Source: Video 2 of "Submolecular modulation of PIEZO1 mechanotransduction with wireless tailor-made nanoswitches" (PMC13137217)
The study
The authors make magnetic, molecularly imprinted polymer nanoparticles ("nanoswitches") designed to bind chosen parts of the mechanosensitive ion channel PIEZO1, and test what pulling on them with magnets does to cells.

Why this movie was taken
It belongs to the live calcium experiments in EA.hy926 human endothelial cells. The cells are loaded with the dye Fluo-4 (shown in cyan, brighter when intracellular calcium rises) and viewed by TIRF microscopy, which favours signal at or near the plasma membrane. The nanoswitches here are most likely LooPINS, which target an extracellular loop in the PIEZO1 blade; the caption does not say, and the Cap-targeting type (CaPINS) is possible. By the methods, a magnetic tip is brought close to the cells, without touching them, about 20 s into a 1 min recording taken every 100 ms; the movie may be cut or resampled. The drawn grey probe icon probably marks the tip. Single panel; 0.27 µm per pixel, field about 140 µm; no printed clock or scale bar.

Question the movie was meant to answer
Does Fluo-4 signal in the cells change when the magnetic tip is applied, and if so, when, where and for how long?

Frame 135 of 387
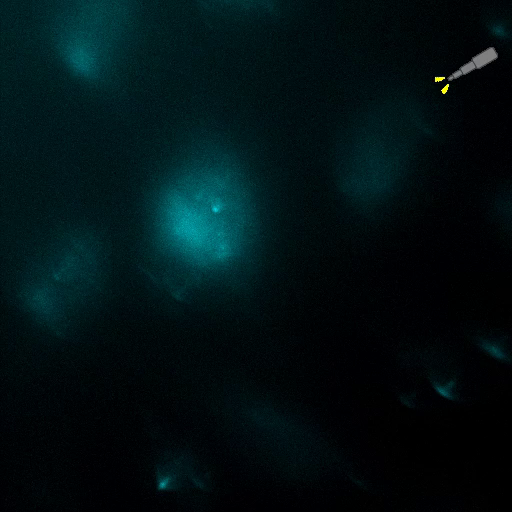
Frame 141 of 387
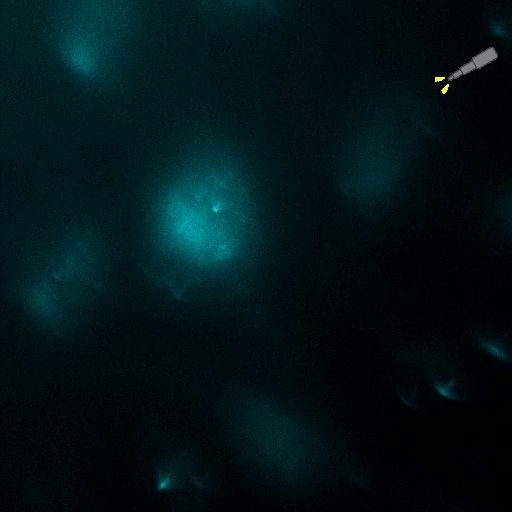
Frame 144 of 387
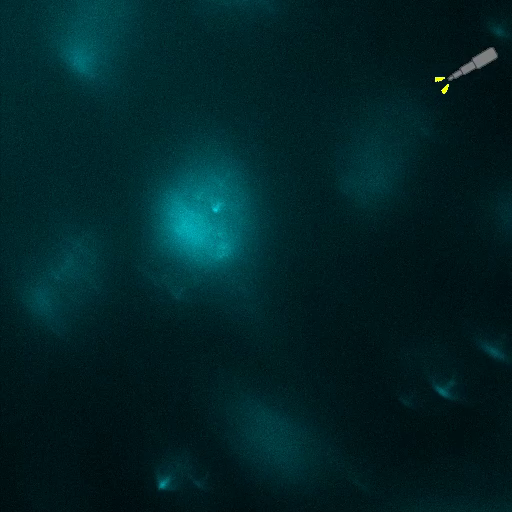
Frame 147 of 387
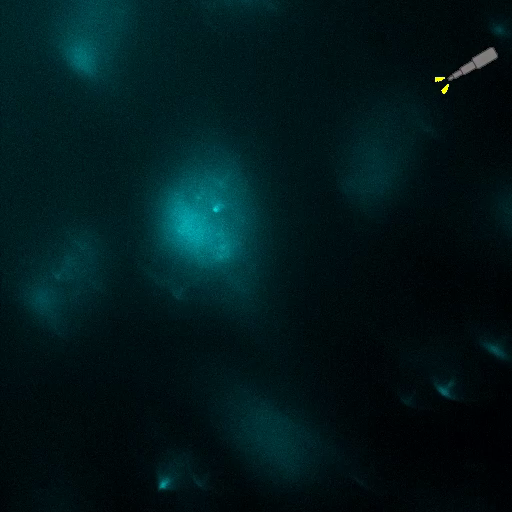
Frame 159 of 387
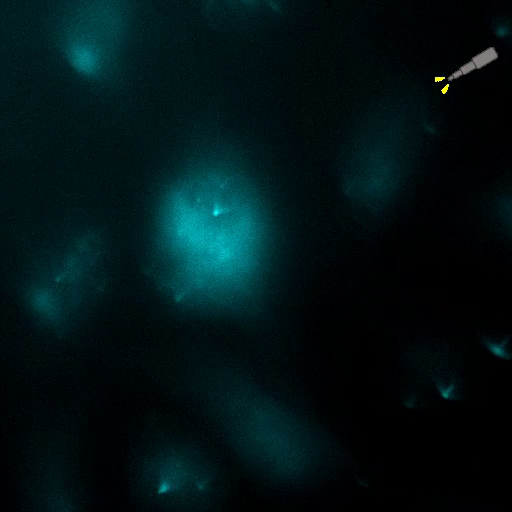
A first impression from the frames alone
The stated 20 s magnet approach may fall near frame 129, just before the first calcium rise, not at the icon's onset. Seen: between about frames 111 and 135 the specks blur into arcs. The lower-centre cell starts brightening near frame 135, and a field-wide light veil peaks near frame 144. Arithmetic: if 387 frames span the 1 min recording, 20 s falls at frame 129 and the icon (frame 81) at about 12.6 s. Inference: the icon may mark tip entry or be loosely placed, while the effective pull comes near frame 129. First-cell latency would then be about 1 s instead of 8 s, which fits direct channel gating better. It also places a mechanical or optical disturbance immediately before calcium, so fluid motion or substrate displacement becomes a direct rival to nanoparticle pulling. The notes treated the second veil only as an artefact.

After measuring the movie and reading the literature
Magnet clock probably right, but dish moved
Nothing in the movie marks a magnet pull at frame 129, and the clip almost certainly does not span a full minute; the blurring just before the first calcium rise is the second step of a dish shift that began before the magnet icon appeared.

The question is when the cells were stimulated. The first reader spread the one-minute recording over 387 frames, put the 20 s approach at frame 129, and so gave the first cell a 1 s latency.

Untested first: there are no timestamps, no tip log and no non-magnetic tip recording, so the exact interval and the cause of the first rise stay open.

What was described is seen. Between frames 111 and 135 specks smear, the lower-centre cell begins to brighten at 132-135, and a whole-field veil peaks at 144. The rise outlasts the veil, so it is not stray light alone.

The arithmetic is not supported. All three movies contain 130 pictures, each shown three times. At the stated 100 ms that is 13 s, leaving 9.9-10.9 s after the icon in 3 of 3 movies, like the 10 s analysis window. The published '4 s after' image of Video 1's field shows a mottled cell and a flashing blob that coincide only about 54, 91 or 96 pictures after the icon; a one-minute span predicts 9, before that cell has risen. The LooPINS mean has a spike near 1.95 s, matching the second veil at 2.0-2.1 s with 100 ms pictures, against more than 9 s otherwise. Against an exact 100 ms, the same '4 s' image would be 5.4 s or later, implying 42-74 ms if its label is literal. The first cell's latency, 18 pictures, is thus 1.8 s at 100 ms but could be about 1 s. Curve fitting did not settle this.

The mechanical part survives, altered. The field shifts from about frame 33, reaching 2 um by frame 78, before the icon; a smaller step at 108-120 brings it to about 2.5 um, and it mostly recovers by 270. Since the tip is brought to the glass bottom, a pushed dish is the natural inference. Could the second step trigger calcium? It closely precedes onset in 1 of 6 regions. But 0 of 6 rose between the larger first step and the icon, 6 of 6 regions in Video 1 rose with under 0.6 px of shift, and 0 of 3 in Video 3 rose in step with its smaller, slower shift. Published group data also favour the nanoswitches. The step remains an uncontrolled possibility for one cell in one movie.

The paper concedes indirect probe effects generally; latency and motion controls are familiar concerns. An identically moved non-magnetic tip would settle it.

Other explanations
A. 387 frames = 60 s and pull at frame 129. For: Methods mention 20 s and 1 min. Against: Fig 4A-i match, Fig 4A-ii spike, no event at 129. About 5%.
B. The second dish step (108-120), through fluid motion or strain, triggered the first calcium rise. For: it precedes the onset of 1 of 6 ROIs (lower-centre) by 5-8 pictures; paper reports small responses without particles. Against: after the larger first step (33-78) 0 of 6 ROIs rose before the icon; the other 5 rose later, spread over 15-41 pictures after lower-centre; 6 of 6 ROIs in Video 1 rose with under 0.6 px shift; 0 of 3 in Video 3 rose in step with its shift (smaller, slower). Group data in Fig 4A-iii (above threshold: LooPINS 68.2%, no particles 15.0%, BINPs 4.1%, LooPINS+GsMTx4 6.0%) disfavour a particle-independent cause in general. About 12% for the first cell; not testable here.
C. Lower-centre rise is only veil or defocus. For: overlaps both. Against: 27.9 at frame 150 after the patch fell to 1.5. Under 5%.
D. Spontaneous activity. For: 1 of 3 Video 3 ROIs waxes and wanes from before its icon; baseline in Video 2 only 27 pictures. Against: 5 of 6 Video 2 ROIs start within 14 pictures of each other. About 10% for the first cell.

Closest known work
Nearest: PMC13137217 (opened): same experiment, clock and general caveat; what it does not show in the passages read is the stepwise shift and its timing. PMC5352684 (opened, passages): questions a 7.8 s delay after magnetic stimulation (MagR neurons) as possible spontaneous firing; same latency concern, no dish motion. PMC8392012 (opened, passages): sham coils control for motion under changing field; same control logic, different device. PMC5063965 (opened, passages): magnetic pulling on Piezo1 domains, read by pressure-clamp, magnet needle 54.7 um above pipette tip; no calcium imaging clock in the passages read. PMC6685976 (abstract only): Piezo1 flickers without external force. What is left is a movie-specific handling note, not new biology.

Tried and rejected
Event at frame 129: none in shift, blur or background. 60 s span: contradicted by Fig 4A-i and the Fig 4A-ii spike. Curve-shape fit: not decisive, and mixed between cell sets. CaPINS spikes at 8.2 and 8.9 s against Video 1 flashes (1.7, 4.1, 5.4, 9.1, 9.6 s at 100 ms): no match, possibly because the mean includes other fields. Frame rate: only PNG frames present. Video 3 background is clipped at zero, so a weak veil could be hidden. A check normalisation, veil maps and onset table discarded (index error).

